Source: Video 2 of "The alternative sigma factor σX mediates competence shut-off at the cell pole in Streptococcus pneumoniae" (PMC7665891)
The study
The authors tag regulators of competence, a transient state switched on by the peptide CSP, with fluorescent proteins in live pneumococci and follow where they are in the cell during switch-on and shut-off. CSP acts through the membrane kinase ComD, which phosphorylates the response regulator ComE.

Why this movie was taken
It is the time-lapse of ComE. Cells carry ComE fused to GFP (green), made from the native comE locus. The study's strains cannot start competence by themselves; CSP is added from outside (100 ng/mL in the methods). Cells lie on a 1.2% agarose slab of growth medium at 37°C. Left panel: GFP fluorescence; middle: overlay; right: phase contrast (cells dark). The caption gives one image every 2 min; the printed clock reads 10 min after CSP in the first frame and 60 min in the last. Scale bar 2 µm. The cell groups differ between these two frames, so the file may contain more than one field; this is unsure.

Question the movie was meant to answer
Where in the cell is ComE-GFP after CSP addition, and does its distribution change over time?

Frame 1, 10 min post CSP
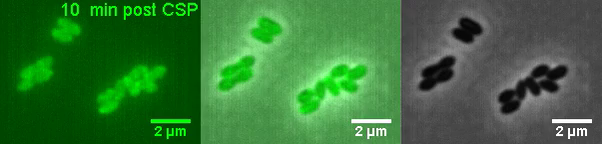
These are pneumococci, ovoid cells that grow as pairs and short chains because daughters often stay attached after division. Known work gives the competence circuit: CSP binds the membrane kinase ComD, which phosphorylates ComE. ComE~P then activates the early com genes, including comCDE itself, so the circuit amplifies its own sensor and regulator. It also activates comX, whose sigma factor switches on the late DNA-uptake and recombination genes, among them dprA. DprA then binds ComE~P and helps close the circuit, usually within tens of minutes. ComE must therefore deal with a membrane kinase, the chromosome and its inhibitor, and the movie asks where it sits as this plays out.

At 10 min after CSP, competence should be near full induction, though GFP reports the regulator's amount and place, not its phosphorylation. ComE-GFP occupies essentially every cell at broadly similar levels, as expected when CSP reaches all of them. It spreads through the cell bodies with mild unevenness and no dominant polar focus, which suggests a largely dispersed pool; membrane enrichment cannot be settled in such small, touching cells. Without a pre-CSP frame, induced ComE cannot be separated from basal. In phase contrast the cells look intact, some still joined end to end.

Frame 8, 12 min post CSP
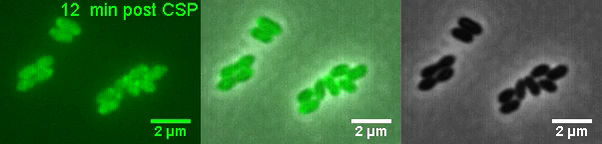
Most ComE stays dispersed through the cell bodies over these two minutes. The same cells sit in the same groups and every one still carries ComE-GFP at broadly similar levels. Two places stand out mildly: the outer pole of one of the paired cells at the end of the largest group, brighter at both 10 and 12 min, and a small spot where the central cells of that group meet. If competence is near its peak, as the known timing suggests, the bulk of the regulator is not concentrated at one site while it is active. That would suit a response regulator that probably shuttles by diffusion between ComD at the membrane and com promoters on the chromosome, with a minor fraction perhaps held locally.

The cells stand out slightly more because the surroundings darkened, which could be bleaching of medium fluorescence or display scaling, so this is not evidence of new ComE synthesis. Growth is barely resolvable: with a doubling time of roughly half an hour or more, each cell would lengthen by only a few percent.

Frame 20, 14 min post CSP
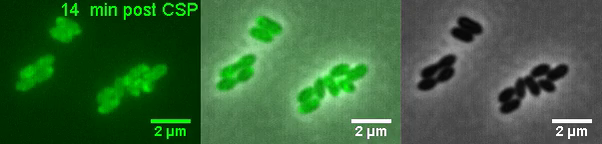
ComE-GFP becomes less even within some cells, although most of it still fills the cell bodies. In the largest group, the cell lying obliquely below the gap is much brighter at its outer end, about 1.8 times the typical cell signal, and the outer pole of one of the paired cells is still the brighter end it was at 10 and 12 min. The paired cells also look slightly stronger along their edges than between them. A fraction of ComE could be gathering at a pole or at the membrane, where ComD sits and would phosphorylate it. For the oblique cell that is a guess from one new time point, and a small focus change or overlapping light from touching neighbours could produce the same pattern.

The earlier description of a dispersed pool holds for the bulk of ComE, but not for all of it. The cells keep their contacts and grow slowly, the small cluster covering about 5% more area than at 10 min. No cell turns or divides, so rearrangement does not explain the unevenness.

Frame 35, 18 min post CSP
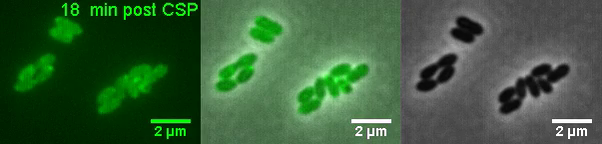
Cells in the largest group begin to rearrange while most ComE still fills the cell bodies. Between 16 and 18 min the oblique cell below the gap turns by about 20 degrees toward the central cells, and in the four-cell group the two rows part, leaving a narrow space in the middle. Slow elongation of attached cells probably levers them apart, though settling on the agarose could contribute.

The bright outer end of the oblique cell weakens by 16 min and is no longer prominent at 18 min. A spot where the central cells meet stays in place at both times. In the four-cell group, a small spot at the edge of one cell, close to its contact with the next, was faint at 12 and 14 min and is clearest at 16 and 18 min.

A spot lasting minutes would outlive free diffusion, so some ComE is probably held locally, perhaps with ComD or another competence protein; without a second marker the partner is unknown, and overlap between cells could add to the central spot. Fluorescence dims slightly, which bleaching could explain without ComE loss.

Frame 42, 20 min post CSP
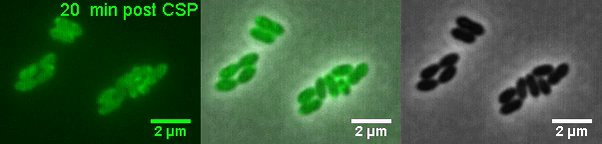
The largest group keeps folding in while the bulk of ComE remains dispersed. The oblique cell turns nearly another 20 degrees toward the central cells, and the end cell above it swings its lower end toward the space this leaves, so probably one movement of attached, elongating cells drives both.

In the four-cell group, the edge spot of 16 and 18 min dims but remains detectable at the same contact. If it is a real assembly, ComE probably leaves it only partly; a small change in focus could also dim it. The spot among the central cells of the largest group persists. Those cells touch, so overlapping light remains a rival explanation there.

In liquid cultures, early com transcripts have fallen below a tenth of their peak by 15 min (PMC3661451), so shut-off is probably under way here, yet ComE-GFP remains in every cell. In other work ComE peaks near 15 min and then holds steady for about 25 min (PMC6066662), which fits shut-off by inhibiting ComE rather than removing it; this movie does not report ComE activity.

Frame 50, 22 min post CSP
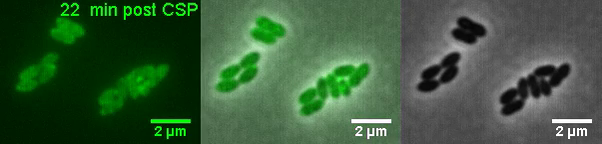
ComE remains mostly dispersed at 22 min, but a compact bright spot persists where the central cells of the largest group meet. It has held its place relative to those cells since 12 min, through their rearrangement, so a local ComE store is more likely than a passing fluctuation. The spot sits by the gap rather than over the darkest part of a cell, and light from three touching cells could still add to it. The edge spot in the four-cell group remains faintly visible at its contact.

The paired cells at the end of the largest group appear as a brighter rim around a darker centre. The dark centre lies over the small gap that phase contrast shows between the pair and the next cell, so the rim reflects cell packing more than ComE moving to the membrane.

The formerly oblique cell now lies almost parallel to the central cells, having turned by nearly 50 degrees since 16 min. The other cells are lengthening, the small cluster covering about a fifth more area than at 10 min, while this cell is not. Every cell retains ComE-GFP.

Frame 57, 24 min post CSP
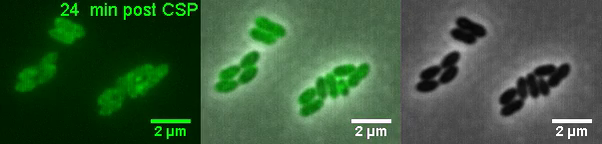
ComE keeps the same arrangement at 24 min: a dispersed pool in every cell, plus two accumulations among the crowded central cells of the largest group. One is the compact spot where the short cell, its taller neighbour and the cell above the gap meet. The other lies along the side of the short cell facing that tall neighbour. Since both keep their places relative to the cells, light adding up at moving contacts is a less complete explanation than before. ComE may be held at the inner end and flank of the short cell, but overlap and tilt cannot be excluded.

The short cell has finished most of its turn and now lies beside the central cells. It measures about 0.8 µm, shorter than the roughly 1 µm it showed at 10 min, and it is a little paler than before. Its tilt out of the plane, or poor growth, could explain this while its neighbours lengthen.

No shared polar or membrane pattern appears, so shut-off, if under way as known timing suggests, brings no visible mass relocation of ComE here.

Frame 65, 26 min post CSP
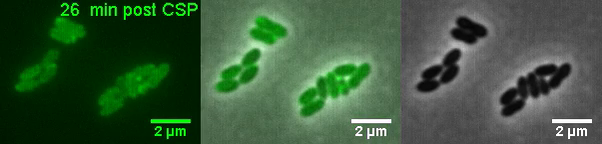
ComE remains a dispersed pool in every cell, and its main local accumulation persists. The compact spot where the central cells of the largest group meet is as distinct at 26 min as at 24 min, and the weaker patch on the flank of the short cell is also still there. This favours ComE held near that contact over a random flicker, though touching cells still add light. A faint brightening also marks the outer pole of the four-cell group, at the end away from the small cluster, where a uniformly filled cell should be dimmer. Video compression alters the finest texture, so weaker mottling should not be read.

The paired cells keep a slightly darker centre over their gap, which still suits packing and gives no support to membrane recruitment.

In the four-cell group, the cell nearest the small cluster has moved closer to it, the space between them narrowing from about 0.8 to 0.6 µm since 22 min. Slow elongation is probably pushing these attached cells apart, though drift or settling on the agarose is possible, and no division is evident.

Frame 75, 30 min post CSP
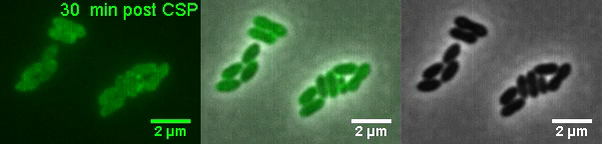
The pneumococci are growing slowly while ComE keeps its mainly dispersed distribution. In the four-cell group, the end cell moves stepwise toward the neighbouring small cluster, the space between them narrowing from about 0.6 µm at 26 min to under 0.4 µm at 30 min. A narrow gap also opens between the two rows of that cluster by 28 min and persists at 30 min. Because the approach continues in the direction noted at 26 min, elongation pushing attached cells outward is more likely than simple drift. In the largest group, the cell along the far side of the gap has lengthened by about half since 10 min and its outline begins to resolve into two halves. No completed division is evident.

ComE-GFP still fills every cell, although the end cell of the four-cell group is dimmer, at about 70% of the cell at the other end of its chain. The compact spot among the central cells of the largest group holds at 28 and 30 min. Competence is probably shutting off by now, as known timing suggests, yet the bulk ComE pool neither disappears nor relocates. That fits inhibition of a stable ComE.

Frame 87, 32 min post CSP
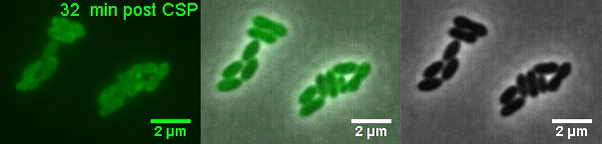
The attached pneumococci continue to spread slowly while most ComE stays dispersed. The end cell of the four-cell group now all but meets the small neighbouring cluster, leaving about 0.1 µm of the space that remained at 30 min. This continues the earlier approach, so growth within the chain is still the likeliest driver, although settling on the agarose could contribute. The cells change little in length over this interval and none completes division. This meeting of two groups is therefore probably simple crowding, not a competence-specific contact.

ComE-GFP still fills every cell, including the end cell, which looks somewhat dimmer and slightly paler in phase contrast than the rest of its chain; a small difference in height or ComE content could explain that. The compact spot where the central cells of the largest group meet persists, and the outer pole of the four-cell group keeps its faint brightening. If competence is closing, as known timing suggests, ComE shows neither abrupt loss nor a new shared location, although the signal cannot tell active from DprA-bound ComE.

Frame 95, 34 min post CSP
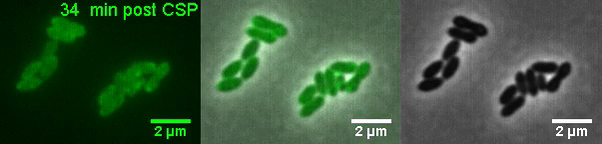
ComE keeps its dispersed bulk, while a patch stands out at one free cell end. In the largest group, the lower end of the long cell beside the gap is now among the brightest places in the group, at about 1.5 times its surroundings, and this end touches few neighbours, so overlap explains it less easily. Some ComE may be held at this pole, but this is its first clear appearance. The compact spot where the central cells meet also persists, a little weaker than at 32 min, as does the faint brightening at the outer pole of the four-cell group. Most other poles and the division sites show nothing similar.

The end cell of the four-cell group is still somewhat dimmer than the cell at the other end of its chain, and it is paler in phase contrast, so a slightly different height in the agarose is plausible. It now touches the small cluster. The central cells of the largest group shift only slightly, and no cell completes division.

Competence is probably well into shut-off by now, judging from known timing, yet the ComE pool outlasts it here without abrupt loss.

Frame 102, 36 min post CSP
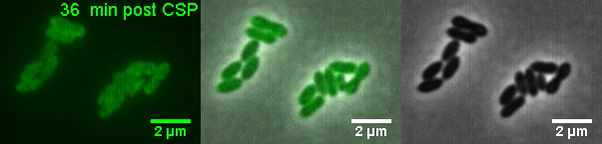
Most ComE remains dispersed, with little change over these two minutes. In the largest group, the free end of the cell beside the gap stays brighter at 34 and 36 min. Some ComE may be retained at that pole, although most neighbouring cell ends do not match it and local thickness or focus could contribute. The compact spot where the central cells meet also stays, moving with those cells, and the outer pole of the four-cell group keeps its faint brightening. ComE accumulations thus hold a few addresses for minutes without being shared by all cells. The cell above the gap has only weak, shifting patches.

Cells look marginally dimmer overall. Bleaching could cause this, as could dilution by growth once comCDE transcription falls, and the movie cannot separate these. Cell contacts hold in phase contrast, and no division is completed. The short central cell looks narrower and paler than the cells beside it, and it has not lengthened as they have.

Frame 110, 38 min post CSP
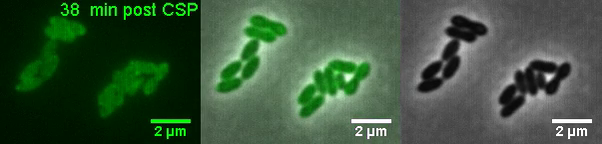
Most ComE is still dispersed at 38 min, while a few cells keep small accumulations near their ends. In the four-cell group, the outer pole of the cell farthest from the small cluster carries a faint spot that has been in the same place since about 22 min. In the largest group, the free end beside the gap and the compact spot among the central cells also persist. The paired cells again look darker over the gap between them while the packing is almost unchanged, which gives no evidence of recruitment to the membrane.

The spot at the free outer pole is harder to attribute to overlapping neighbours, so a small ComE fraction is probably retained there, perhaps by ComD or another competence protein; the partner is not labelled. It is faint, no brighter than the inside of the same cell, and counts mainly because a uniformly filled pole should be dimmer. Most poles lack one. The cells move little and all keep ComE-GFP, so probable shut-off still brings no abrupt ComE loss.

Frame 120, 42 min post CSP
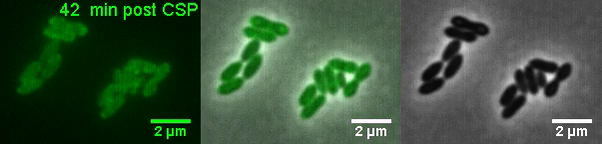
ComE remains mainly a dispersed pool, and the faint polar accumulation of the four-cell group passes a test of persistence. The outer pole of the cell farthest from the small cluster is a little softer at 40 and 42 min than at 38 min, but it stays at the same place and stays as bright as the cell interior. In the largest group, the free end beside the gap and the compact spot where the central cells meet also hold at both times. Division sites show no such signal. A minor ComE fraction may therefore be held at a few poles and contacts, while most poles show no clear accumulation; small differences in height could still shape this.

The two middle cells of the four-cell group part slightly at the narrow space between them, while the chain keeps its contact with the small cluster. Their slow lengthening is probably adjusting the packing. In the largest group, the waist of the long cell beside the gap becomes clearer, so a division is advancing there. ComE-GFP still fills every cell at a stage when known timing says competence is probably largely closed.

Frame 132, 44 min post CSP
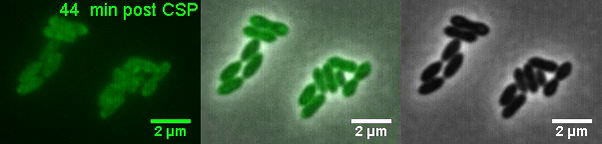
Most ComE stays dispersed in every cell, with no wholesale relocation over these two minutes. The few local accumulations also hold: the compact spot where the central cells of the largest group meet, the free end of the cell beside the gap, and the faint outer pole of the four-cell group. Division sites gain no focus. Cells look marginally dimmer, which bleaching or slow dilution could explain without targeted ComE degradation.

The two cells beside the gap are joined by a waist that is clearly deeper and paler than at 38 min, so constriction is progressing. The long cell above the gap, now about 1.5 µm, shows no clear new constriction. In other work, the competence protein ComM delays the start and end of constriction, and single competent cells doubled in about 42 min against 30 min without CSP (PMC5696345). The slow division here could partly reflect that delay, but slow growth on agarose would look the same, and this movie has no uninduced control.

Known timing says competence has probably largely closed. The lasting ComE pool still fits shut-off by inhibition, although GFP cannot report DprA binding.

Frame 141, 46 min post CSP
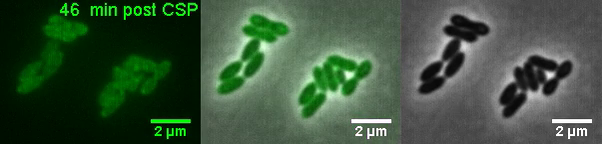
ComE keeps its mainly dispersed distribution at 46 min, and the same few accumulations persist. The free end of the lower cell beside the gap is brighter than at 44 min, the compact spot where the central cells meet is still present, and the outer pole of the four-cell group keeps its faint brightening. No division site joins them, so these marks stay specific to a few cell ends and contacts.

The short central cell is clearly paler in phase contrast than its neighbours, and the change has been gradual since about 20 min. It has not lengthened while the cells around it have grown. A focus change would be expected to come and go, so slow loss of cell density or failing growth is a plausible reading, with a gradual tilt as the rival.

The two cells beside the gap stay joined at their narrow waist, which is still deepening. If they are sisters, septation between them is probably nearly finished, and pneumococcal daughters often stay attached after division anyway. A missing separation is therefore weak evidence for a ComM division delay.

All cells retain ComE-GFP, but a stable protein made earlier would look the same as continuing synthesis.

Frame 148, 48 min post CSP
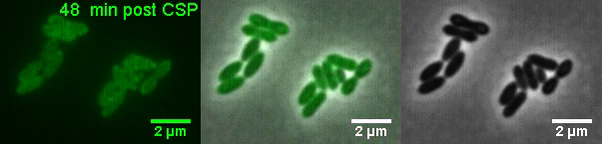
The short central cell of the largest group looks unwell while most ComE stays dispersed around it. It is the palest of the group, its contrast has been declining gradually for nearly half an hour, and its outline measures about 0.7 µm while its neighbours have lengthened. A steady trend of this kind favours failing growth or slow loss of cell density over a passing focus change, although a slow tilt as the group crowds would also look pale. It keeps an outline and ComE-GFP, so it has not burst. The lower end of a nearby long cell is pale too, without a similar decline in size.

The compact spot where the central cells meet, which had lasted since 12 min, is noticeably weaker. The free end of the lower cell beside the gap stays bright, and a new spot appears at the end of the long cell above the gap that faces the joined pair. ComE-GFP thus still marks a few cell ends and no division site.

The waist between the two cells beside the gap is now distinctly pale, so they are close to separating.

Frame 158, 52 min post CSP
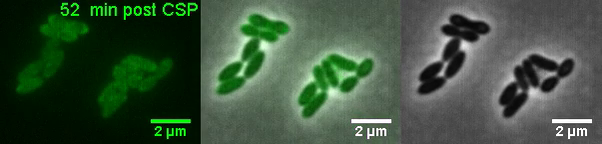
The short central cell of the largest group most likely lyses in this interval. In phase contrast it drops from dark to a grey ghost between 48 and 50 min and has almost vanished by 52 min, while its touching neighbours stay dark. This ends its gradual paling. ComE-GFP does not vanish with it: the signal beside the tall neighbour stays near the level of intact cells. Light from neighbours may fill in there, or ComE-GFP may be retained with the remains. A cell squeezed above the focal plane is a weaker alternative that would also keep some fluorescence.

The cause is unknown. Competent pneumococci make the lytic enzyme CbpD and are protected by ComM. When all cells become competent, no fratricide is expected (PMC9910801), so CbpD killing would need a poorly protected cell. LytA autolysis or light damage would look alike, and carrying ComE-GFP does not prove this cell became competent.

The lower cell of the pair beside the gap swings by roughly 10 degrees toward the vacated space, perhaps because its support is gone. Elsewhere most ComE remains dispersed, and the end of the long cell above the gap keeps its spot.

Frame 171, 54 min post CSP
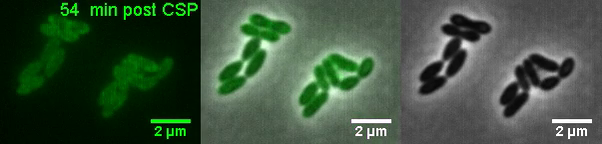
The neighbours of the lost cell keep settling into the space it left. The lower cell of the pair beside the gap turns by another 15 degrees or so, lying flatter with its inner end now touching the central cells, while its partner tips more upright and the two stay linked at their pale waist. Continued movement in the same direction supports the idea that the lost cell had been holding them apart, although their own elongation could also push them there. No dark cell reappears at the vacated site, which favours lysis over a cell that merely left focus. Signal at the level of intact cells remains in that corner, from retained ComE-GFP or from light of the neighbours closing in.

The upper partner looks paler at its centre, but its edge stays dark and it keeps ComE-GFP. A small tilt as it turns would explain this; only further fading would suggest a second lysis.

Most ComE remains dispersed in the surviving cells. The long cell above the gap keeps a bright end near the pair, as it has since 48 min, but no matching focus forms at division sites, so neither the lysis nor probable competence exit causes a general relocation.

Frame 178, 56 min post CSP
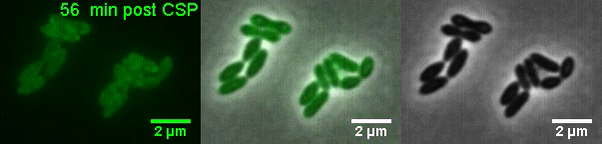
The survivors are still closing in, more slowly, and most ComE stays dispersed in every one of them. The lower cell of the pair beside the gap turns by a further 7 degrees or so and its upper partner by about 10, so the shift after the loss is slowing rather than finished. The waist between them is now nearly as light as the surroundings, which suggests that these sisters have almost separated although they still move together. The upper partner is slightly pale at its centre but keeps its dark edge and ComE-GFP, so a second lysis gains no support.

In the small cluster beside the four-cell group, both rows keep a narrowed middle, which probably marks division sites or joined sisters. ComE-GFP gathers at neither waist. A spot lies instead at the outer end of the lower row, and the end of the long cell above the gap has stayed bright since 48 min. Some ComE is therefore held at, or seen more strongly at, a few cell ends, with overlap possible where neighbours touch. Competence has probably closed by now, on known timing, while the surviving cells still carry the regulator.

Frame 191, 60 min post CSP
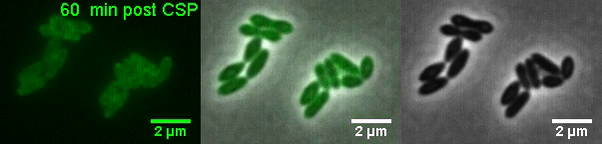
The largest group keeps closing around its gap while most ComE stays dispersed. Between 56 and 58 min the end of the long cell nearest the pair and the lower cell of the pair draw together, nearly sealing the narrow channel between them. By 60 min the lower cell has turned by about 10 degrees more and lies flatter, still in contact with its upright partner. The lost cell's neighbours are probably still packing down, perhaps helped by slow elongation. The upper partner keeps its pale centre, dark edge and ComE-GFP, so a second lysis remains unsupported.

The spot at the end of the long cell is still strong at 58 min and weakens by 60 min, where the cells now crowd together. The outer pole of the four-cell group keeps its faint brightening, in place since about 22 min. Over the 50 minutes shown, a few accumulations lasted for ten minutes or more at particular cell ends and contacts, but no relocation shared by all cells appeared. At a time when competence has probably closed, intact cells still carry ComE. That fits shut-off by inhibition of a stable protein, but dim signal and touching cells limit what can be said about a membrane- or DprA-bound fraction.

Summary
CSP activates the membrane kinase ComD, which phosphorylates ComE. Active ComE switches on the com genes, and in other work DprA later binds ComE~P and closes the circuit. GFP here reports only ComE's amount and place. From 10 to 60 min, most ComE stayed dispersed in every intact cell. A few modest accumulations persisted: where the central cells of the largest group meet (12–46 min), at the free end of the lower cell beside the gap (from 34 min), and faintly at one outer pole of the four-cell group (from 22 min). An edge spot in that group peaked at 16–18 min. Signal above background roughly halved and the surroundings dimmed in parallel, so bleaching probably contributes, besides dilution by growth or ComE loss.

The cells grew and rearranged. One cell turned by about 50 degrees to lie beside its neighbours at 16–22 min, the four-cell chain reached the small cluster at 32–34 min, and one long cell beside the gap divided into a pair whose waist deepened from about 38 min. The cell that had turned failed to lengthen, paled gradually from about 20 min and vanished in phase contrast at 48–52 min, probably by lysis; its neighbours kept settling into the space to the end. The persistent ComE pool fits shut-off by inhibition. In other work ComE peaks near 15 min and is stable (PMC6066662).

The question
The movie answers this partly. ComE-GFP is mainly dispersed through the cell bodies, with modest local accumulations that can last ten minutes or more at a few poles and cell contacts, and no shift shared by all cells to a pole, membrane or division site. These accumulations are weaker than the discrete DprA-GFP foci in the companion movie, which are visible from 10 min. The longest-lasting central spot sits among touching cells, so overlap could add to it; the free poles are better evidence but faint. The three groups can be followed throughout, so this is one field. No pre-CSP frame, membrane marker or activity reporter is shown, and imaging starts at 10 min. Early recruitment, the partner at these sites, and changes in phosphorylation could all be missed.

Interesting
First, one cell probably lyses among intact neighbours after a slow decline. It could be failed protection against CbpD, LytA autolysis or light damage. I am fairly confident of lysis, not of its cause; ComE-GFP signal stayed in that corner, so a cell lifted out of focus is not fully excluded. Compare cbpD, lytA and comM mutants with and without CSP, adding a dead-cell stain.

Second, the cell lost is the one whose outer end was very bright at 14 min and that adjoined the lasting central spot. Aggregated or excess ComE might mark a stressed cell, but crowding could explain both, and one cell proves nothing; my confidence is low. Track isolated cells, relating early ComE-GFP to survival beside a free-GFP control.

Third, a few poles keep ComE while most do not. This could be binding to a polar partner such as ComD, or differences in height and overlap. My confidence is moderate that the patches persist, low about the cause. Image ComE-GFP with labelled ComD and DprA in well-separated cells, with and without CSP, beside a free-GFP control.

